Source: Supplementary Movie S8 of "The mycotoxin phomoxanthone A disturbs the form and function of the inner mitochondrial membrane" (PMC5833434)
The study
The authors treat cultured mammalian cells with PXA, a natural product of the fungus Phomopsis longicolla, and test what it does to mitochondrial activity and shape, and which known regulators of mitochondrial fission and fusion are involved.

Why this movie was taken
It belongs to a set of live recordings comparing mouse embryonic fibroblasts (MEFs) of different genotypes. The cells here are DRP1-knockout; DRP1 is a dynamin that mediates fission of the outer mitochondrial membrane. They stably express mito-DsRed (red), which localises to the mitochondrial matrix; the outer membrane is not labelled. Single panel, spinning disc confocal, 60x oil objective, 561 nm excitation, 37 °C. PXA (10 µM) was added at about t = 9 min, so the earlier frames are before treatment. The printed clock (h:min:s) runs from 0 to about 26 min 20 s. The file has 384 frames, some repeated. Scale bar 11 µm.

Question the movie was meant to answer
In cells lacking DRP1, does the shape of the mitochondrial matrix network change after PXA is added, and if so, how and when?

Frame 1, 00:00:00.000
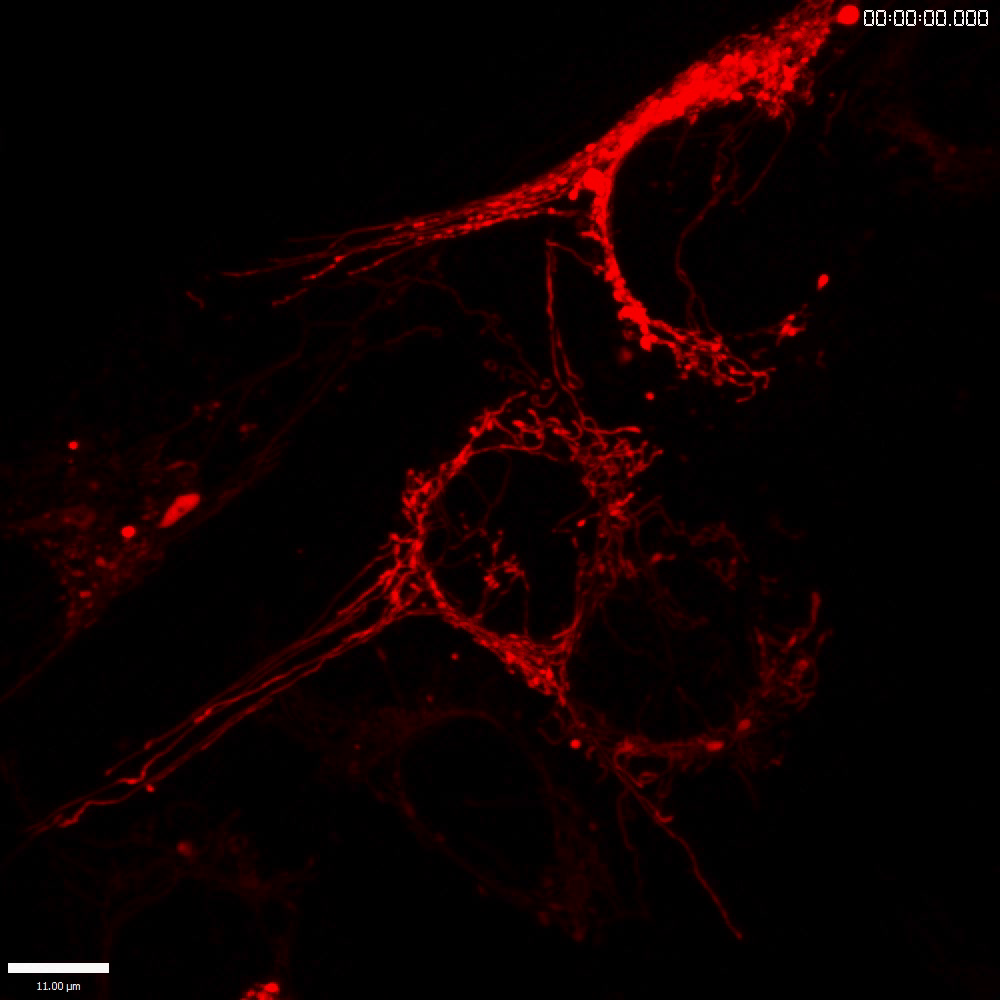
These fibroblasts keep their mitochondria as a membrane network whose shape depends on fusion (mitofusins on the outer membrane, OPA1 on the inner) opposed by fission, in which DRP1 normally assembles around the outer membrane and constricts it. These cells lack DRP1, so fusion goes largely unopposed. Mito-DsRed fills the matrix and therefore reports the shape and continuity of the innermost compartment; it cannot show whether the outer membrane is divided. PXA, still about nine minutes away, will test whether the matrix can break up without DRP1.

Before treatment, the network is in the elongated state expected without fission. Thin, mostly smooth tubules, some running for more than 10 µm, extend in parallel bundles into the cell processes, probably along microtubules, while the rest tangle around the dark, unlabelled nuclei. Only the brightest cell's process departs from this: some of its tubules already look finely beaded. A few thin tubules cross the nuclear area, presumably above or below the nucleus. Some swollen, bright bodies sit among the tubules, especially in the brightest cell; similar mitochondrial bulbs are known in other DRP1-deficient cells, so neither rounded forms nor fine beading can later be credited to PXA by themselves. Brightness differs greatly between cells, probably from reporter expression and focal position, and the densest perinuclear mass is too saturated to resolve. The moderately bright central cell, with its separable tubules, gives the clearest baseline.

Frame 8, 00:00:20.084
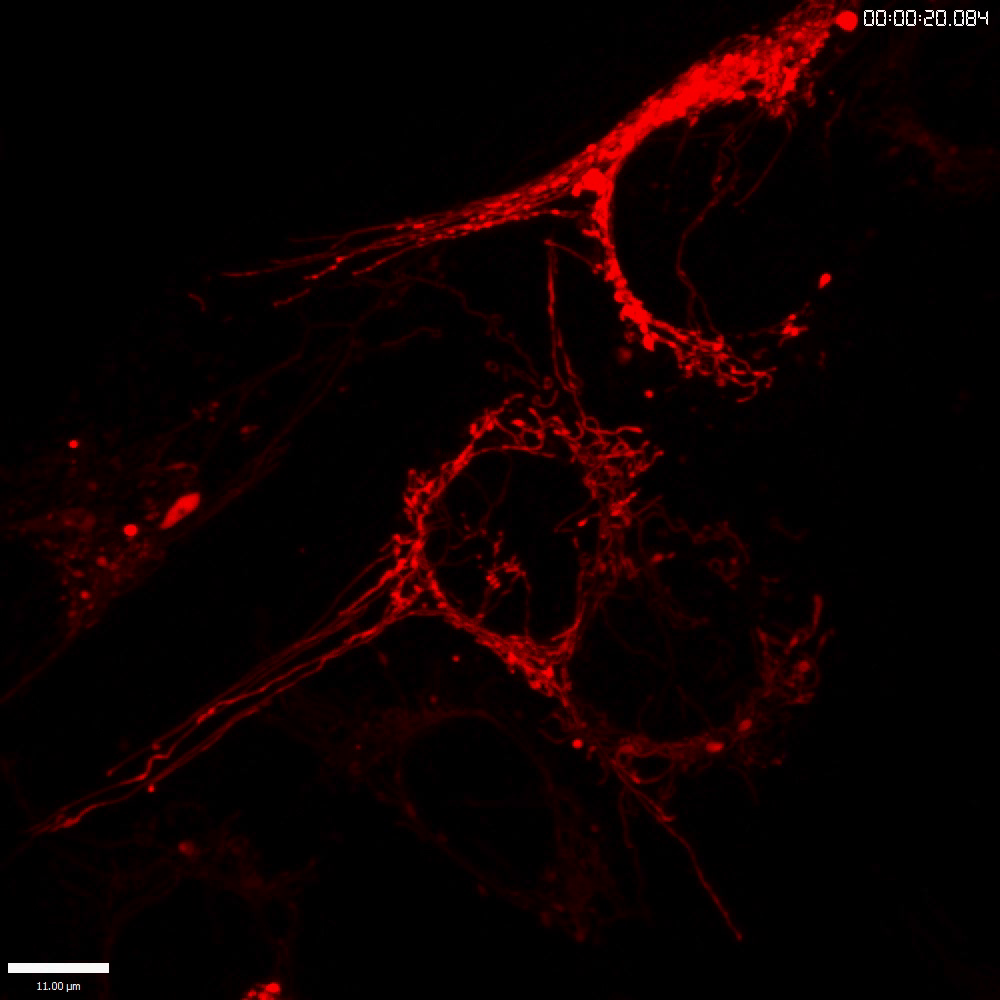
The untreated network keeps its architecture over these 20 seconds: tubules are displaced and bent, but none visibly breaks up or swells. The clearest movement is in the long process of the central cell, where a kink in the bundled tubules shifts by roughly 1–2 µm toward the cell body and the stretch beyond it lies straighter. Motors pulling on the tubules along microtubules, or slack passing along a flexible tubule, could produce this. With only two distinct time points, the movement cannot be assigned to either cause.

Around the nucleus, the same loops and branches remain recognisable, and the swollen bodies persist with little change in size. Loss of DRP1 therefore leaves the mitochondria mobile and pliable while the matrix stays in long tubules. This sets the baseline for PXA: bending and small displacements are ordinary behaviour here, so a drug response would have to show as a lasting change in matrix shape or continuity.

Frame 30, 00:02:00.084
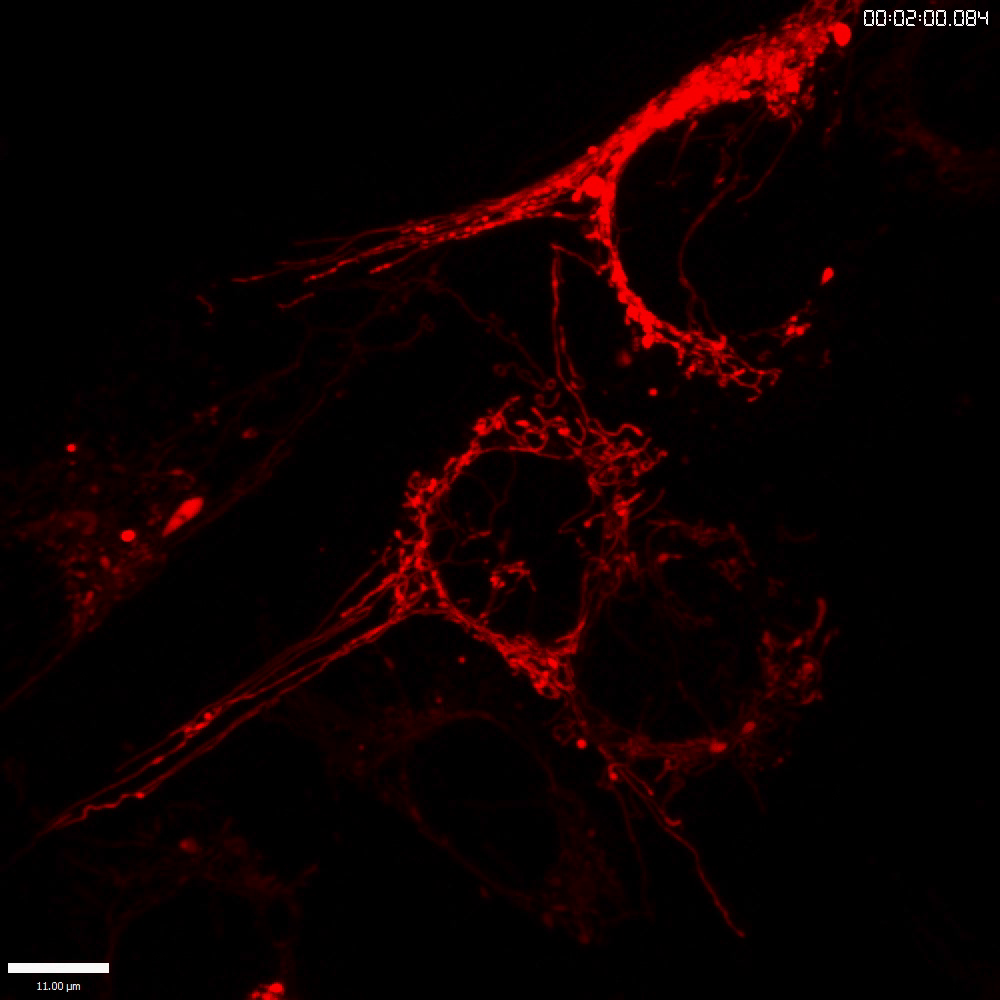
The DRP1-deficient cells keep remodelling their mitochondria without visibly dividing the matrix: two minutes in, the network is still long, smooth tubules. The movement again shows best in the long process of the central cell, where the sharp kink has straightened out and a wavy stretch now lies on a tubule closer to the process tip. Slack in these flexible tubules is therefore probably redistributed as motors and the cytoskeleton load and release them, though whether this is the same slack or a different tubule cannot be told.

Over the central nucleus the small tangle of tubules has drawn into a tighter cluster, and in the neighbouring cell a loop at the base of its long tubule has opened into separate, partly curled strands. The swollen bodies shift slightly without clear growth or splitting. Curling, clustering and transient waviness therefore also belong to the untreated baseline, and a single bent or clumped tubule would be weak evidence for a PXA effect.

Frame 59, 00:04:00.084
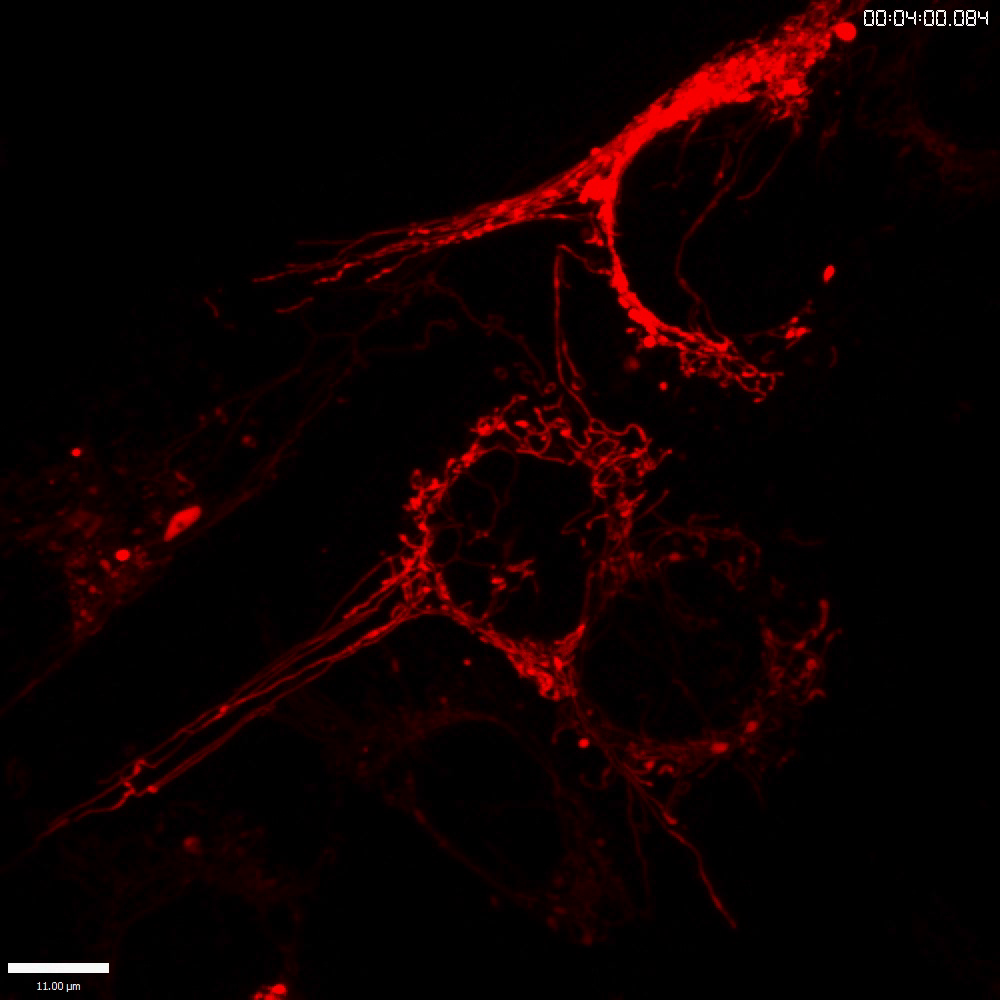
A DRP1-deficient cell briefly constricts its mitochondrial matrix five minutes before any PXA. In the dimmer cell beside the central one, the long tubule in its process is smooth at 3:20, carries thick swellings joined by thin stretches at 3:40, and is smooth again at 4:00. The central cell's process shows patchy thickening at 3:20 that has largely evened out by 4:00. Spontaneous, repeated constriction of the inner compartment has been described in Drp1-knockout fibroblasts (PMC5472732), so this is probably an intrinsic behaviour. Recovery within about 20 seconds favours pinching of one continuous matrix over division and refusion.

Otherwise the cells keep repositioning long tubules. In the central cell's process, the wavy stretch near the tip gives way to a compact, angular fold closer to the cell body, so tubule slack seems to gather and disperse repeatedly, probably as motors pull against local attachments. In the brightest cell's process, one tubule end lies about 2 µm nearer the cell body, and several tubules keep the fine beading they had at the start. A PXA effect would have to be widespread and persistent to stand out from this.

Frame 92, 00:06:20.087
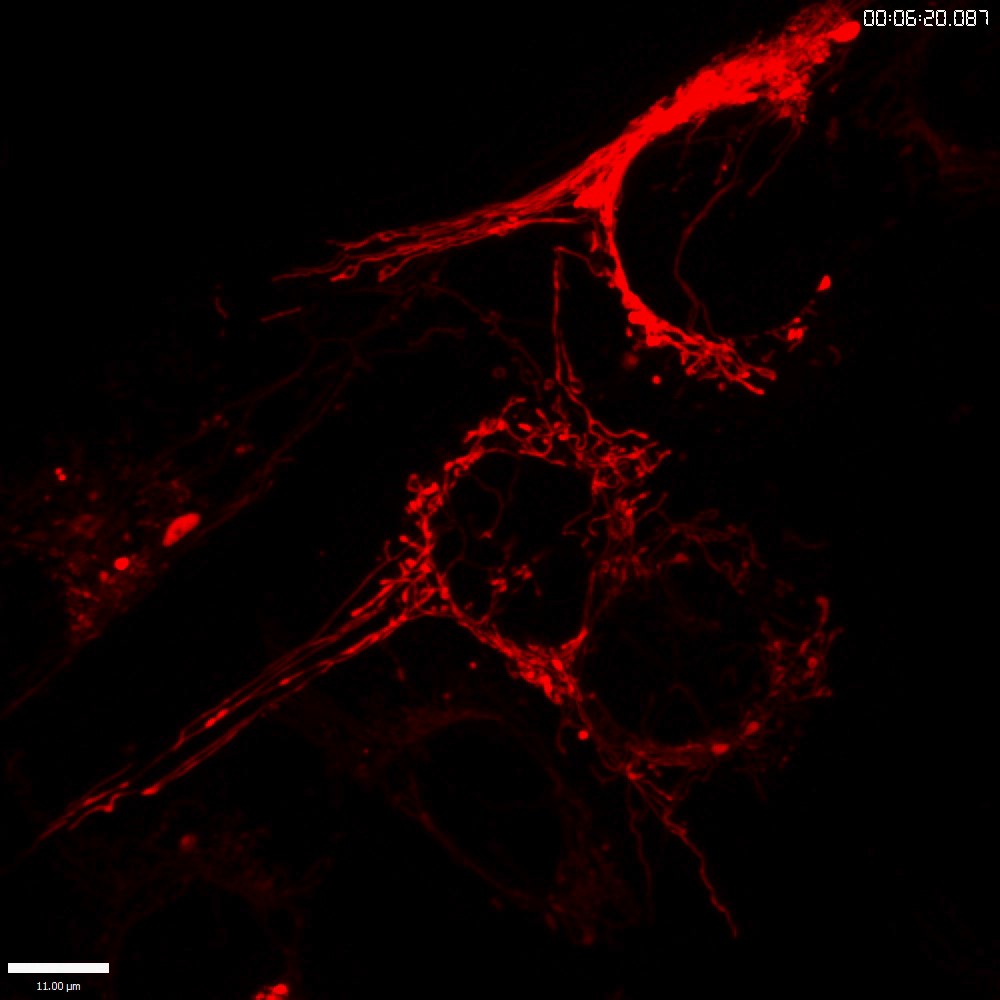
The brightest cell now constricts its matrix throughout its process, still without PXA. At about 5:20 its tubules turn into rows of thick beads and swollen ends, with some beading also on the thin tubule crossing its nucleus. They are largely smooth again by 5:40 and continuous at 6:20, smoother than the finely beaded state this process had before. The central cell stays tubular at 5:20, so a focus shift or bad exposure is unlikely; by 6:20 its process carries a few thickened stretches of its own.

Near-synchronous beading within a single cell suggests a cell-wide signal. In neurons, calcium entering the matrix induces this kind of inner-compartment constriction, suppressing Drp1 prolongs it, and Drp1-knockout fibroblasts show it too; light damage may also provoke similar shapes (PMC5472732). Nothing here reports calcium. Recovery this fast favours reversible pinching within a continuous outer membrane, though the matrix label cannot prove it.

Tubule ends in that process have since pulled back about 2 µm and curled into loops. Beading across one cell, as in the dimmer cell at 3:40, is therefore not enough to show a PXA effect: it would have to persist and spread across cells.

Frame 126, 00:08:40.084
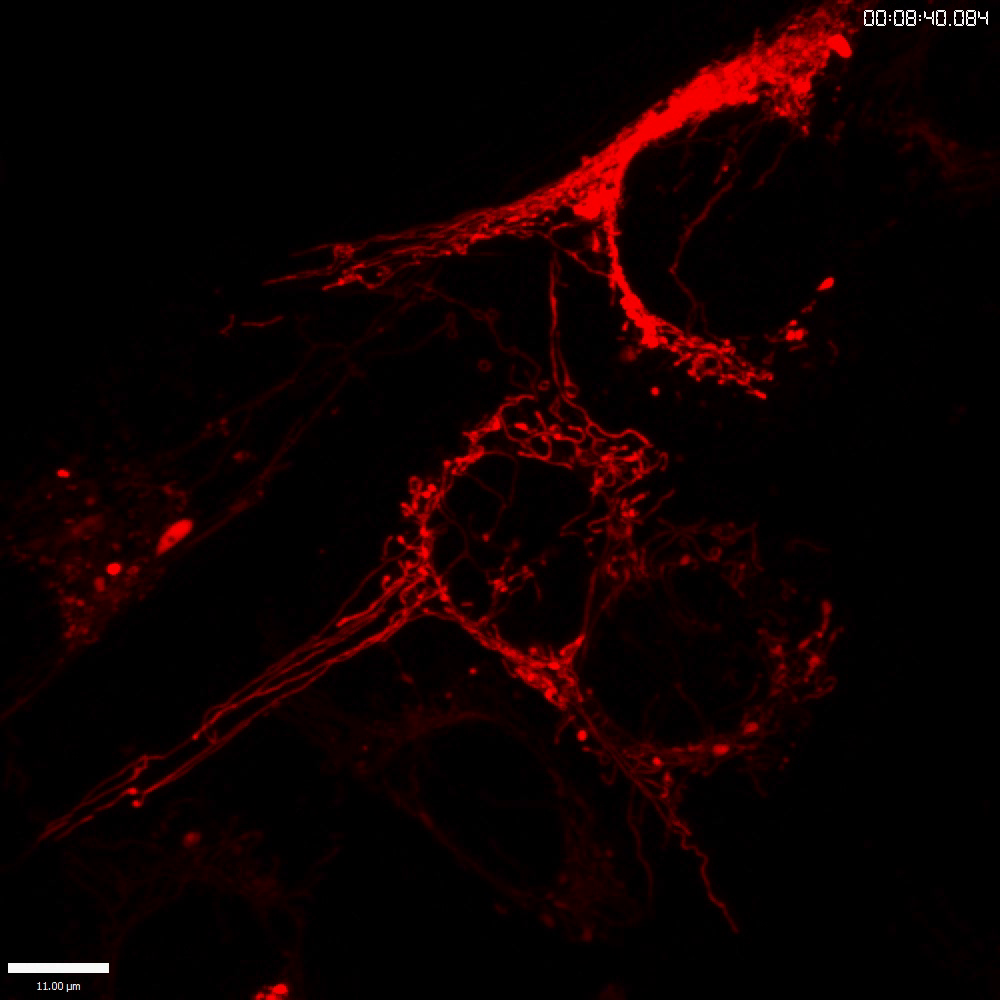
The brightest cell constricts its matrix a second time before PXA arrives. At 6:40 the tubules in its process become beaded, and at 7:00 they carry short, thick segments joined by thinner stretches. By 7:20 they are mostly continuous again, while the central cell stays tubular. Recurrence and recovery within about 40 seconds strengthen the case for reversible pinching driven by a signal within that cell, possibly calcium; full division and refusion is less likely. The process then regains a finely wavy or granular look to 8:40, and tubules at the far side of its nucleus curl into loops, perhaps from lost tension.

Where a long tubule from the central cell seemed to meet a strand beside the brightest cell, a gap opens by 7:20. This may be two overlapping tubules sliding apart rather than one matrix dividing. In the central cell's process, thickened stretches even out into slender tubules. The baseline just before PXA is thus elongated but restless: two strong episodes in the brightest cell, one in the dimmer cell's process and milder patchy thickening in the central cell, each reversed quickly.

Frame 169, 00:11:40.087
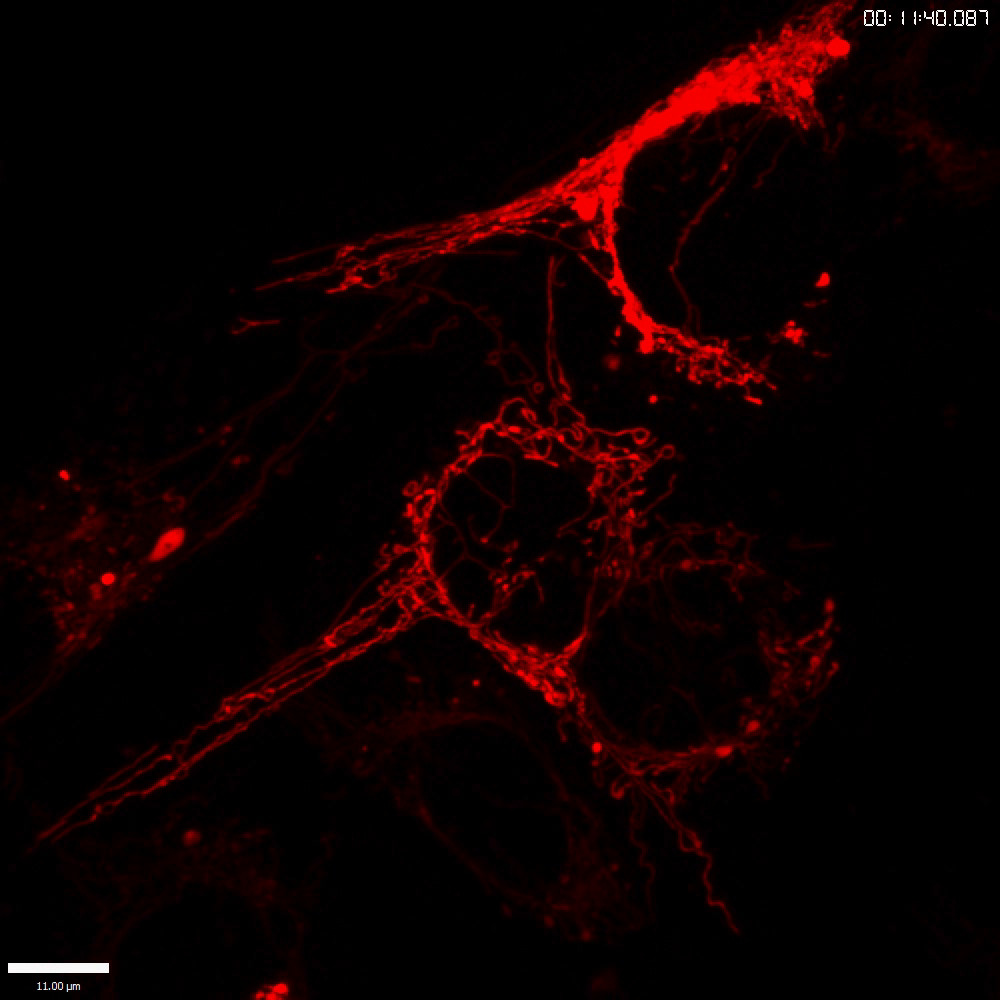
The central cell constricts its matrix about a minute after PXA is due, then recovers. At 9:40 its tubules are still continuous. At 10:00 those in the long process and in the strand reaching toward the brightest cell carry bright swellings joined by thin or dim stretches, with only patchy swelling around the nucleus and none on the fine threads over it. By 10:20 they are mostly smooth again. A very faint cell farther along follows separately: its long, nearly parallel tubules are smooth at 10:40, dotted at 11:00 and continuous again at 11:20, while the central cell stays tubular. The cells therefore pinch independently rather than together.

This resembles the brightest cell's episodes before treatment, so PXA, the disturbance of adding it, or another spontaneous signal could be the trigger. Recovery within about 20 seconds again favours reversible inner-compartment constriction, with calcium a possible cause.

By 11:40 the brightest cell's process holds smoother tubules, while the central cell's are long but wavier and slightly uneven, with some small loops by the nucleus. No lasting matrix fragmentation has appeared in these DRP1-deficient cells in the roughly two and a half minutes since PXA.

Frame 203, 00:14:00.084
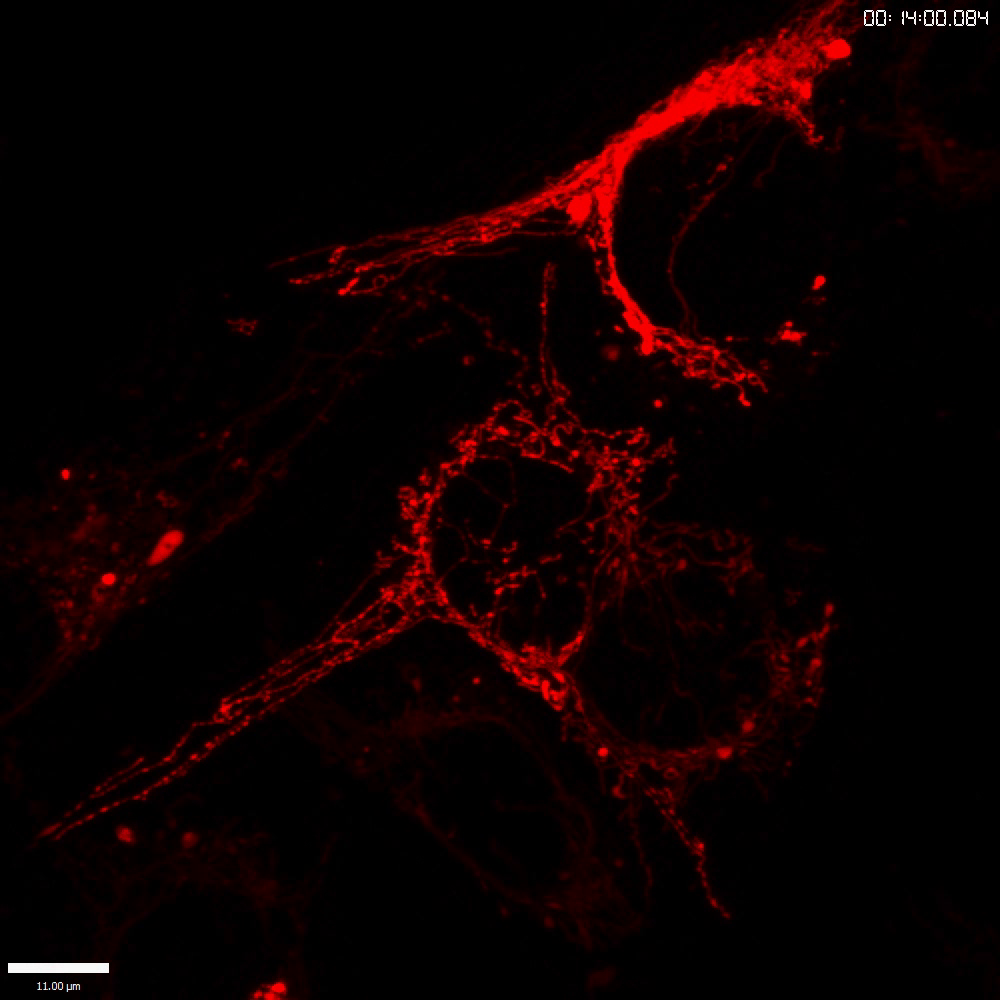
The DRP1-deficient cells are now constricting their matrix in several cells at once, the kind of spread that no earlier episode showed. The central cell leads: from about 12:00 its tubules stay unevenly swollen instead of smoothing out again, and from 13:40 these swellings sharpen into dots. The brightest cell beads briefly around 12:20 and largely smooths by 12:40, as it did before PXA. Between 13:40 and 14:00 two more places switch abruptly: the process of the dimmer cell becomes two rows of beads, and a faint curved strand between the central and brightest cells becomes dotted. The tubules of the very faint cell that beaded at 11:00 remain continuous, and at 14:00 the brightest cell is beaded only toward some tubule tips.

The beads still follow the former tubule paths, so the inner compartment is probably pinching, or even dividing, within a largely preserved outer membrane, without DRP1. The wider spread about five minutes after PXA favours a drug effect, perhaps through loss of inner-membrane potential or disturbed ion balance; neither is measured here. Fine threads over the nuclei of the central and dimmer cells are mostly continuous. Persistence, the other criterion, has begun only in the central cell.

